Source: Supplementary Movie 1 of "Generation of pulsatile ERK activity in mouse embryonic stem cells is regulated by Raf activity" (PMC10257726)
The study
The authors made mouse embryonic stem cell lines (EKAREV-NLS-EB5, from the feeder-free line EB5) that stably express a nuclear FRET biosensor for the kinase ERK, and use live imaging to follow ERK activity in single cells under maintenance and differentiating conditions.

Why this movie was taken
It is part of the basic description of undifferentiated cells. One colony is filmed in maintenance medium (serum plus LIF, with blasticidin S to remove differentiating, Oct4-negative cells); no inhibitor or added FGF4 is mentioned for this movie. The sensor is in nuclei, so each coloured oval is a nucleus. Colour shows the FRET (YFP)/CFP ratio, a proxy for ERK activity; the colour scale is not given, but warm colours (yellow, red) are presumably high and blue low. The authors caution that the ratio is unreliable in dividing cells, where fluorescence drops. Confocal microscope, single panel, one frame every 3 min, printed clock 0 h 0 m to 4 h 27 m. No scale bar is seen.

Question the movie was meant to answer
How does ERK activity in individual cells of an undifferentiated colony behave over time, and how do cells of the same colony compare?

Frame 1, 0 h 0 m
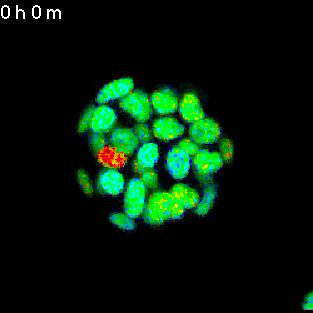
This compact colony of about 25 mouse embryonic stem cells balances two signals. LIF in the medium supports self-renewal through STAT3, while FGF4, which such cells are known to secrete themselves, activates the Ras-Raf-MEK-ERK cascade and primes them to leave pluripotency. Active ERK enters the nucleus and phosphorylates the EKAREV-NLS sensor there; the phosphorylated segment binds the sensor's own WW domain, bringing CFP and YFP together and raising FRET. Because phosphatases reverse this, the ratio can follow both rises and falls. The movie asks whether each cell holds its own ERK level or fluctuates, and whether neighbours change together.

At the start, the cells already differ despite sharing one medium. Most nuclei have intermediate ratios, several in the interior and toward one side are lower, and a touching pair at the colony edge is somewhat higher. High and low cells lie side by side, which argues against a simple centre-to-edge gradient, although one frame cannot separate stable differences from pulses caught at different phases. One nucleus stands far above the rest. Its sensor is still held in a compact nucleus about as bright as its neighbours', so strong ERK activity is the likelier reading; a dividing cell would be expected to dim as its sensor disperses.

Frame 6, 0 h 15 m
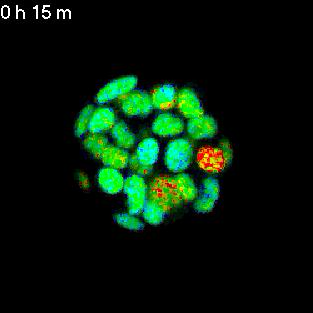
Individual cells are switching ERK on and off within minutes, and the first three to do so touch each other. The nucleus that was already very high at the start stays so until 9 min, then falls to intermediate by 15 min with its outline and brightness intact, so this was a true pulse. Beside it, a round nucleus rose from a low ratio to a strong peak by 6 min and was near baseline by 15 min. A dimmer nucleus on its other side, low until 9 min, fires at 12 min and is also back to intermediate by 15 min. Each burst probably passes through Ras-Raf-MEK and is ended by phosphatases and negative feedback. The staggered firing of three neighbours allows local relay, but does not prove it. Two interior nuclei stayed low throughout, so a colony-wide surge of FGF4 is unlikely.

On the opposite side, another cell climbed from 9 min and is still high, either a further pulse or the approach to mitosis. In the edge pair, one cell's ratio has climbed from about 12 min while its nucleus has begun to dim and turn speckled, perhaps because its nuclear envelope is breaking down and releasing the sensor; its ratio is then no longer a safe ERK reading.

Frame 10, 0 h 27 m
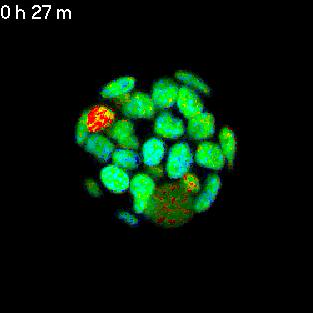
The colony's ERK activity continues as separate single-cell bursts. The cell that was high at 15 min, opposite the first pulse, returned stepwise to an intermediate ratio by about 24 min while its nucleus stayed intact, so this was a pulse and not the approach to mitosis. Reversal in under 10 min needs both declining kinase input, probably through negative feedback on Ras-Raf-MEK, and phosphatases that reset the sensor.

Across the colony, another cell jumped from an intermediate to a high ratio between 18 and 21 min and remains high. Its outline is still compact, so a new pulse is likely, though entry into mitosis is not excluded. Two touching nuclei near it drifted lower, and the two interior nuclei stayed low, so no shared surge is evident.

The dim, speckled cell has spread its sensor across a much larger area, supporting nuclear envelope breakdown; its ratio is not a usable ERK reading.

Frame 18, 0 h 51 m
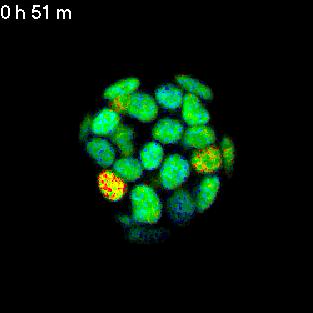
Individual cells fire ERK repeatedly: the round nucleus that peaked at 6 min has now fired twice more. Low at 30 min, it was strongly active at 36 to 39 min, fell to near baseline by 45 min, then rose again by 51 min with its outline intact. Such quick re-firing suggests that negative feedback shuts the pathway off only briefly. In other work on embryonic stem cells in serum and LIF, pulses are also often consecutive and differ between cells (PMC8918804).

The cell that was high at 27 min had returned to baseline by 36 min with an intact nucleus, settling that it was a pulse. Separate bursts followed at the top of the colony, beside the dividing cell, and later on the opposite flank, where the cell that fired at 15 min fires again near 48 min; the two interior nuclei stayed low. The round nucleus fired just after its neighbour by the dividing cell; local relay is possible, but one pair cannot exclude coincidence.

The speckled cell has probably completed mitosis. Its high ratio collapsed between 36 and 42 min, and by 45 min its diffuse sensor had given way to two dim, separated bodies, likely daughters re-importing it. A fall just before the split would fit loss of CDK1 activity, which is known to phosphorylate earlier EKAR sensors (PMC12616953), so neither the high nor the low ratio is a dependable ERK reading.

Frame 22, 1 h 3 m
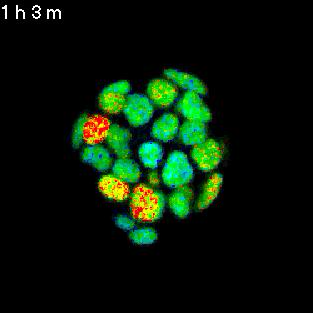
Several cells start new ERK pulses within about 6 min of each other, yet the colony as a whole does not respond. A cell at the top rises from low at 54 min to a peak at 60 min and is already falling. A cell on the flank jumps to a very high ratio between 57 and 60 min and stays there, and a large cell at the bottom keeps climbing. The two interior nuclei stay low, as does a cell lying between the two active flank cells, so a uniform FGF4 surge or simple travelling wave is unlikely. The bottom cell borders the edge cell that re-fired, so local relay remains possible.

That edge cell's third pulse has lasted at least 12 min, against about 9 min for its first, so pulse length varies even within one cell, perhaps with the timing of negative feedback.

The two dim post-mitotic bodies became compact and brighter, which strengthens their reading as daughters re-importing sensor; their low-to-intermediate ratios are becoming more trustworthy.

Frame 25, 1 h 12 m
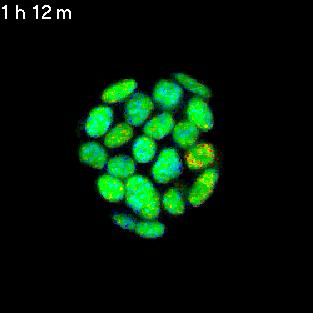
The active cells now shut ERK off one after another, and the colony settles to mostly low-to-intermediate activity. The large bottom cell falls steeply between 1 h 3 m and 1 h 6 m, while the edge cell touching it is still very active at 1 h 6 m, eases at 1 h 9 m and reaches baseline only by 1 h 12 m. The very active flank cell also declines stepwise over these 9 min. All three nuclei stay intact, so these are pulses ending, not mitoses. Even if one neighbour triggers another, shutdown is probably timed inside each cell, by negative feedback on Ras-Raf-MEK with phosphatases resetting ERK and the sensor. The edge cell's third pulse lasted roughly 20 min, about twice the flank cell's.

On the opposite flank, one cell jumps to a high ratio at 1 h 9 m and is already declining at 1 h 12 m. It is the same cell that fired near 15 and 48 min, so it returns to firing on its own irregular schedule. It fires far from the other strong pulses, beside only a mildly raised neighbour, which favours cell-intrinsic initiation without excluding relay. The two interior nuclei remain low.

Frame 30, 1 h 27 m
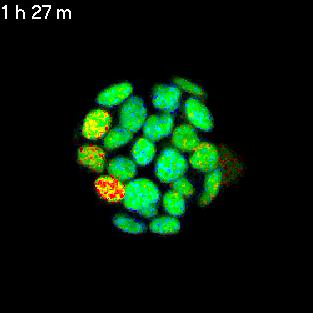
Several cells fire ERK again, now staggered along one flank and at the bottom of the colony. Between 1 h 15 m and 1 h 18 m, a lower flank cell and a small bottom cell both jump from low or intermediate to high ratios. The small cell is one of the two daughters that re-imported their sensor near 1 h, so it fires within about 35 min of its birth, while its sister stays low; in other work, embryonic stem cells pulse most in the early part of the cell cycle (PMC8918804). It is back to near baseline by 1 h 27 m, while the flank cell peaks at 1 h 24 m and remains high. An upper flank cell follows at 1 h 21 m and is already falling. All three nuclei stay intact, so these are credible pulses, again with cell-specific durations.

The flank cell lying between the two active ones starts rising only at 1 h 27 m, which does not fit a wave passing straight from cell to cell. The large nucleus touching the lower flank cell has not responded. A shared local FGF4 rise, met by cells differing in readiness to fire, could explain this clustering, as could chance.

A dim, diffuse body spreading from the opposite edge may be a dividing, dying or out-of-focus cell; its ratio is not usable.

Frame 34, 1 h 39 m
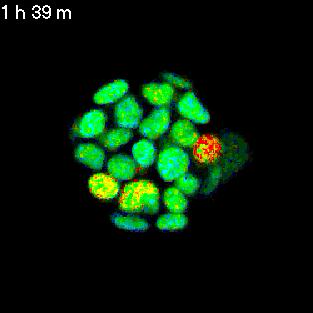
The large cell at the bottom now fires ERK: it jumps between 1 h 30 m and 1 h 33 m, peaks near 1 h 36 m and is easing by 1 h 39 m. Its lower corner stays low, probably because a second, inactive nucleus overlaps it, since free sensor should mix within one nucleus. The lower flank cell touching it had been active for about 15 min first, so relay through a locally shed ligand is possible, but the delay also suits independent firing.

Pulse length again differs between neighbours. The middle flank cell peaks at 1 h 30 m and is back to baseline by 1 h 36 m, whereas the lower flank cell stays active for over 20 min, as if negative feedback engages later there. On the opposite edge, a cell jumps to a high ratio only at 1 h 39 m; its rounded nucleus leaves a pulse or mitotic entry open. The adjoining diffuse body broadens and its high ratio collapses between 1 h 33 m and 1 h 39 m, much as the first dividing cell's did just before its daughters appeared, so it is probably also leaving mitosis. The two interior nuclei remain low.

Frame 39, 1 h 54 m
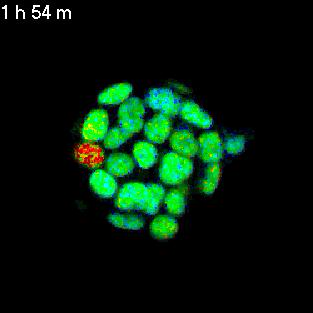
Much of the colony now fires ERK almost together, the first clear shared response. Between 1 h 42 m and 1 h 45 m, at least eight of the roughly 19 nuclei that can be followed rise at once: cells along the upper flank, the two central cells that had been persistently low, and a small lower cell. So many simultaneous rises far exceed what independently timed pulses of these cells would produce. Most fall by 1 h 48 m, while the strongest flank cell declines over 6 to 9 min. That graded decay, and unresponsive cells at the top and bottom, argue against a simple imaging flicker. A brief, shared ligand stimulus, perhaps FGF4, could trigger cells ready to respond, though nothing here reports the ligand. The large bottom cell, just past its own pulse, does not re-fire, and the lower flank cell simply goes on declining, as if both were refractory.

The next flank cell responds late, rising at 1 h 51 m and very high by 1 h 54 m; local relay, independent firing or mitotic entry remain possible. The high cell on the opposite edge returned to baseline with an intact nucleus, confirming a pulse. Beside it, the diffuse body has condensed into a nucleus with a very low but recovering ratio, as expected if it is re-importing sensor after mitosis.

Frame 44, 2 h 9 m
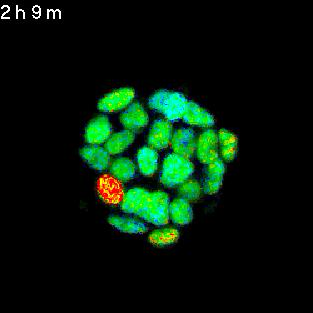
The colony goes back to separate single-cell ERK bursts, with no further shared response in these 15 min. The flank cell that was very high at 1 h 54 m falls to baseline by 2 h 3 m with its nucleus intact, so it was a pulse and not mitotic entry. A small lower cell fires more briefly, peaking at 2 h 0 m and returning to baseline by 2 h 6 m.

The next cell down the flank stays low throughout its neighbour's pulse, then jumps between 2 h 3 m and 2 h 6 m and remains very high. Firing only after that pulse has ended argues against fast contact relay, though slow ligand relay or independent firing remains possible. The jump within one 3-min interval suggests switch-like activation, probably through Ras-Raf-MEK.

The former diffuse body on the opposite edge is now a compact nucleus, supporting sensor re-import after mitosis. Its ratio climbs from low to moderately high, perhaps a young daughter reactivating ERK, though sensor recovery could contribute. A bottom cell starts rising at 2 h 9 m.

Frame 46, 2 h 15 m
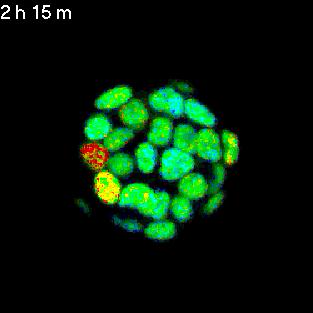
Two neighbouring flank cells fire ERK one after the other, with a delay that does not establish signalling between them. The lower one, very active at 2 h 9 m, declines stepwise to a moderately high level by 2 h 15 m with its nucleus intact, so this is a pulse and not mitosis, but it has not yet shut off. The cell just above it stays low to intermediate until 2 h 12 m, then jumps to a very high ratio within 3 min. This is the same cell that peaked near 1 h 54 m, so it is re-firing after about 20 min, once its feedback inhibition has probably relaxed. An interior cell next to both does not respond, so any shed ligand would have to act selectively on cells ready to fire.

The bottom cell's rise was weak and is back to baseline by 2 h 15 m. The presumed young daughter on the opposite edge stays moderately high for at least another 6 min, more like sustained activity than a short burst, though sensor recovery could still contribute.

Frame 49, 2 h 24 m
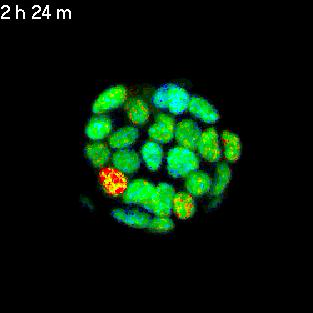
Two touching flank cells now move in opposite directions. The upper one switches ERK off stepwise, reaching intermediate by 2 h 21 m and near baseline by 2 h 24 m with its nucleus intact, so this was a pulse of about 9 min. The lower one, after its dip at 2 h 15 m, rises again from 2 h 18 m and is very high at 2 h 24 m, so it has stayed active for at least 18 min. Its feedback probably reduced Ras-Raf-MEK output without shutting it off, whereas the upper cell's feedback, or its phosphatases, won fully. A ligand level shared by both cells could not by itself explain this divergence, and the interior cell beside them still does not respond.

A small lower cell, separated from that pair by the large bottom nuclei, jumps to moderately high only at 2 h 24 m, probably an independent start. The presumed daughter on the opposite edge remains moderately high after 15 min, and the two interior nuclei remain low, which fits cell-specific ERK regimes.

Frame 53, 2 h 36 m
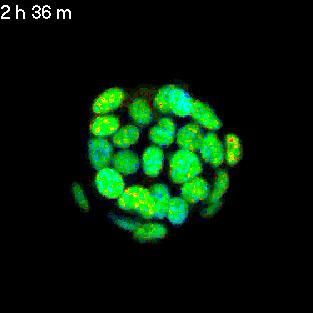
The colony's three active cells switch ERK off at very different rates, so by 2 h 36 m most nuclei are back at low-to-intermediate ratios. The lower flank cell declines steadily from 2 h 24 m to baseline at 2 h 36 m, ending about 30 min of activity that included one dip. The same cell was active for a similar time from 1 h 18 m, so long pulses recur in it. The small lower cell peaks at 2 h 27 m and is near baseline by 2 h 33 m. On the opposite flank, a cell beside the presumed daughter jumps within 3 min to a very high ratio at 2 h 27 m, then falls mostly between 2 h 30 m and 2 h 33 m. All three nuclei stay intact, which fits pulses ended by cell-specific feedback and phosphatases.

The presumed daughter eases slightly until 2 h 27 m and rises clearly at 2 h 30 m, so its activity is not simply sustained. Its rise just after its neighbour fires allows local relay, but coincidence is equally possible. The large bottom cell rises only mildly by 2 h 36 m, not yet a clear pulse.

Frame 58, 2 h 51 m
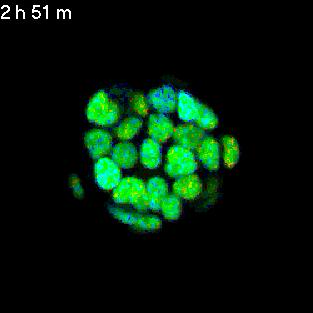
Single cells fire ERK again at separate sites, and most are near baseline by 2 h 51 m. The cell beside the presumed daughter jumps to a very high ratio within 3 min at 2 h 39 m, peaks at 2 h 42 m, then declines to near baseline by 2 h 51 m with its nucleus intact. It is the cell that fired at 2 h 27 m, so its feedback has probably relaxed in about 12 min.

The daughter stays at its lower level as this neighbour peaks, then rises at 2 h 45 m to 2 h 48 m. Repeating that order modestly strengthens the case for relay, perhaps through a locally shed ligand, but two independent rhythms could also coincide twice.

A cell on the opposite flank peaks more weakly at 2 h 42 m, and the small lower cell re-fires at 2 h 45 m, about 18 min after its last peak. The large bottom cell's mild rise fades without becoming a strong pulse, and the central cells stay quiet, so no colony-wide stimulus is evident. At the top, a faint diffuse patch of sensor turns from a high to a low ratio around 2 h 45 m, as the dividing cells did, perhaps another mitosis lying partly out of focus; its ratio is unusable.

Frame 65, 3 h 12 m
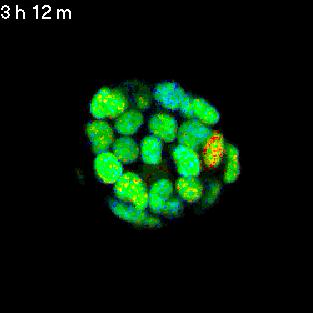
Separate cells keep firing ERK, and one pulse is followed by another in a neighbouring cell. At the upper corner of the colony, one of two overlapping nuclei jumps within 3 min to a very high ratio at 2 h 57 m, peaks near 3 h 0 m and is back near baseline by 3 h 9 m. Its partner stays low despite their contact, so a shared ligand level cannot alone decide who fires. The cell just below begins rising at 3 h 0 m, is high from 3 h 3 m to 3 h 6 m and falls at 3 h 9 m; this order allows local relay but does not prove it.

The small lower cell fires at 2 h 57 m, only about 12 min after its last pulse, too far away for contact relay from the corner. The cell beside the presumed daughter stays low until 3 h 6 m, then is very high at 3 h 12 m, probably re-firing after a longer quiet period; the daughter has eased again. Dim, diffuse sensor appears in the central gap, perhaps from a dividing or out-of-focus cell, so its ratio is unusable.

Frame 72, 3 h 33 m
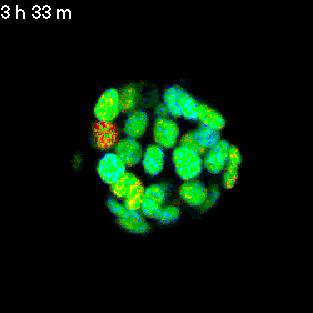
Three cells fire ERK pulses in turn on the two sides of the colony, with most cells between them staying low to intermediate. The cell beside the presumed daughter peaks at 3 h 15 m, is still very high at 3 h 18 m, and is near baseline by 3 h 30 m with its nucleus intact, again showing a fast rise and slower, probably feedback-driven shutdown. The daughter stays near intermediate during this peak, then is clearly raised at 3 h 27 m to 3 h 30 m and begins easing. This is the third time the order has repeated, which strengthens the case for local relay; but the daughter's lag has grown from about 3 to 15 min, so two separate rhythms remain possible.

Across the colony, the lower flank cell fires a brief pulse at 3 h 21 m and is near baseline by 3 h 27 m, far shorter than its earlier 30-min activity; the upper corner cell rises mildly in the same frame. The cell just below that corner stays low from 3 h 18 m to 3 h 30 m, then jumps to very high by 3 h 33 m. It last peaked near 3 h 6 m, so it is probably re-firing after feedback relaxed; mitotic entry is not yet excluded. Its corner neighbour was only mildly raised beforehand, weak evidence for relay there.

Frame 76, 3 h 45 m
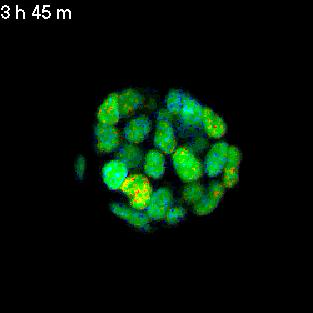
A second, smaller ERK burst appears in the middle and lower part of the colony. Between 3 h 33 m and 3 h 36 m, the two usually quiet interior cells, the cell below the larger one and a small bottom cell all jump together, while the already raised large bottom nucleus rises a little further. The upper cells mostly do not. The lower flank cell touching that large nucleus stays low; it fired its own pulse about 15 min earlier and may be refractory. Such selectivity argues against an imaging flicker. A brief, local ligand rise, perhaps FGF4, acting on cells ready to respond is plausible, and relay faster than one frame is also possible. Fewer cells join than at 1 h 45 m, so a chance alignment is harder to exclude here, although both interior cells took part each time.

Shutdown is cell-specific: the small bottom cell is still high at 3 h 39 m, the smaller interior cell is near baseline by 3 h 42 m and the larger by 3 h 45 m, while the large bottom nucleus remains moderately high, probably reflecting differences in feedback or phosphatase activity. The cell below the upper corner returned to near baseline by about 3 h 42 m with its nucleus intact, confirming a pulse and not mitotic entry.

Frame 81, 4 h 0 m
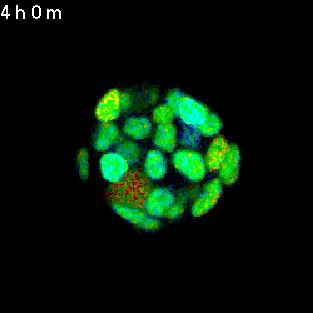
The large bottom cell appears to be entering mitosis while, across the colony, another cell fires a true ERK pulse. This is the cell that pulsed near 1 h 3 m and 1 h 36 m. Its nucleus stays moderately high until 3 h 51 m; its ratio then climbs as its outline turns ragged, and by 4 h 0 m its sensor is dim, speckled and spread over a wider area. This suggests nuclear envelope breakdown has released the sensor into the cytoplasm. The first dividing cell showed the same order, a climb at 12 to 15 min and then dispersal. The late climb is therefore not usable as ERK activity, and the persistent elevation I attributed to slow feedback may partly reflect approaching division.

On the opposite edge, the inner cell of a touching pair, probably the one beside the presumed daughter, jumps at 3 h 54 m, peaks at 3 h 57 m and is already falling at 4 h 0 m with its nucleus intact. If it is the same cell, about 42 min separate this peak from its last, against 15 min once before, so its firing is not a regular clock. Its outer partner does not follow, giving no new support for relay. The interior cells stay low to intermediate.

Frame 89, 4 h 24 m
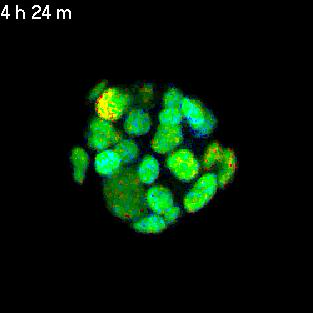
The large bottom cell remains in mitosis while other cells follow very different ERK programmes. Its sensor stays dim and spread through a rounded cell for the full 24 min, with no daughters yet visible, so it has not re-imported sensor into new nuclei. Its high ratio holds until 4 h 18 m and fades by 4 h 24 m. In other work, CDK1 phosphorylates EKAR sensors that lack a corrected substrate domain (PMC12616953), so falling CDK1 near anaphase could explain this drop. The first dividing cell's ratio fell in the same way just before it split, though weak fluorescence makes either reading unsafe.

The upper corner cell strengthens its activity to a peak near 4 h 9 m and stays raised through 4 h 24 m with its nucleus intact, unlike its overlapping partner. Its feedback probably only dampens the pathway. A small bottom cell, probably the early daughter that has fired repeatedly, instead fires at 4 h 12 m to 4 h 15 m and is near baseline by 4 h 21 m. In the opposite edge pair, the inner cell re-fires modestly at 4 h 9 m and again at 4 h 21 m; its partner's changes are too slight to support relay.

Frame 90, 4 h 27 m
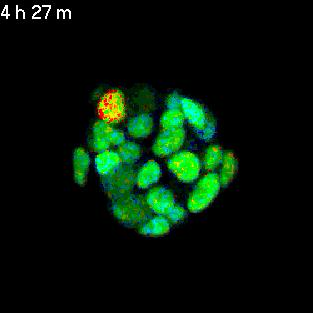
The large bottom cell is now dividing in two: between 4 h 24 m and 4 h 27 m its single rounded body narrows at the middle into two dim, adjoining bodies. This supports anaphase followed by furrowing, roughly half an hour after the apparent envelope breakdown, about the same time the first dividing cell took from dispersal to two bodies. The sensor is still diffuse in both halves, so the daughters have not clearly rebuilt importing nuclei, and their low-to-intermediate ratios cannot be read as ERK. The fall in ratio just before the split fits CDK1 inactivation, and now repeats what the first division showed, though this remains a guess.

The upper corner cell jumps to a very high ratio in the same 3 min, while its overlapping partner is no longer distinct, probably out of the focal plane. My earlier explanation, that weak feedback kept this cell's ERK raised, is now less secure: the dividing cell also showed long elevation and a late climb. A renewed pulse or mitotic entry is possible, and the movie ends before deciding. Most other cells stay low to intermediate, so no shared response accompanies the rise.

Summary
Mouse embryonic stem cells balance LIF-supported self-renewal against ERK signalling, which in other work is driven largely by the cells' own FGF4: Fgf4-mutant cells do not pulse until FGF4 is added (PMC8918804). In this colony, individual cells fire ERK in repeated pulses. The nuclear sensor often jumps within 3 min and usually returns to baseline in about 6 to 20 min, as with the round nucleus that peaked at 6 min. Some cells re-fire after 12 to 20 min, while that round, lower flank nucleus later stayed active for about 30 min twice, to 1 h 48 m and to 2 h 36 m. Negative feedback on Ras-Raf-MEK, with phosphatases resetting ERK and the sensor, probably ends each pulse. Most pulses were separate, but at least eight cells rose together at 1 h 45 m, and a smaller group at 3 h 36 m. The colony remained compact throughout. Cells also divided: an edge cell lost its nuclear confinement of the sensor by 18 min and gave two bodies by 45 min, the large bottom cell did so near 4 h 0 m and split by 4 h 27 m, and a diffuse cell at the opposite edge probably finished mitosis near 1 h 40 m.

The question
The movie clearly shows that ERK activity fluctuates within single cells and differs between cells of one colony. Intact nuclei rise and fall at 0 h 0 m to 0 h 15 m, 0 h 57 m to 1 h 12 m, 2 h 12 m to 2 h 24 m and 3 h 30 m to 3 h 42 m, while touching neighbours often stay low. At 2 h 15 m to 2 h 24 m, two adjoining cells change in opposite directions. Firing rates also differ: one opposite-flank cell fired about eight times, the two central cells twice, and a nucleus just above them never. Coordination is only partly answered. The 1 h 45 m event far exceeds what independent pulse timing would give, but the 3 h 36 m one does so only marginally. Whether firing rates are lasting traits cannot be told from 4.5 h without a ratio scale and secure tracking of overlapping nuclei. Ratios in dividing cells do not count as evidence.

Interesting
Usually quiet interior cells joined both group bursts, while cells that had just fired, such as the large bottom cell at 1 h 45 m, tended to sit out. A shared ligand rise met by non-refractory cells could explain this. I am confident of the first synchrony, less of the second, and least of the cause. FGF receptor inhibition or Fgf4-null cells would test the ligand.

A cell beside the presumed daughter peaked before that daughter rose three times (2 h 27 m, 2 h 42 m, 3 h 15 m), and the two records match best with the daughter 3 to 6 min behind. This could be local relay, but single lags ran from about 3 to 15 min, the daughter also rose without a preceding pulse, and later pulses gave no clear follower, so my confidence is low to moderate. Optogenetic Raf activation in one cell, with and without blocking ligand shedding, would test it.

Both well-seen dividing cells climbed in ratio before their sensor dispersed, and fell sharply just before splitting; the probable third shows the same fall. CDK1, known to phosphorylate earlier EKAR sensors (PMC12616953), could explain both, as could true ERK changes. A phospho-dead sensor, a chromatin marker, and MEK or CDK1 inhibitors would separate them. One daughter of the first division then fired at least six times in about two hours while its sister rose once weakly, which partly fits other work finding pulses most frequent early in the cell cycle (PMC8918804).

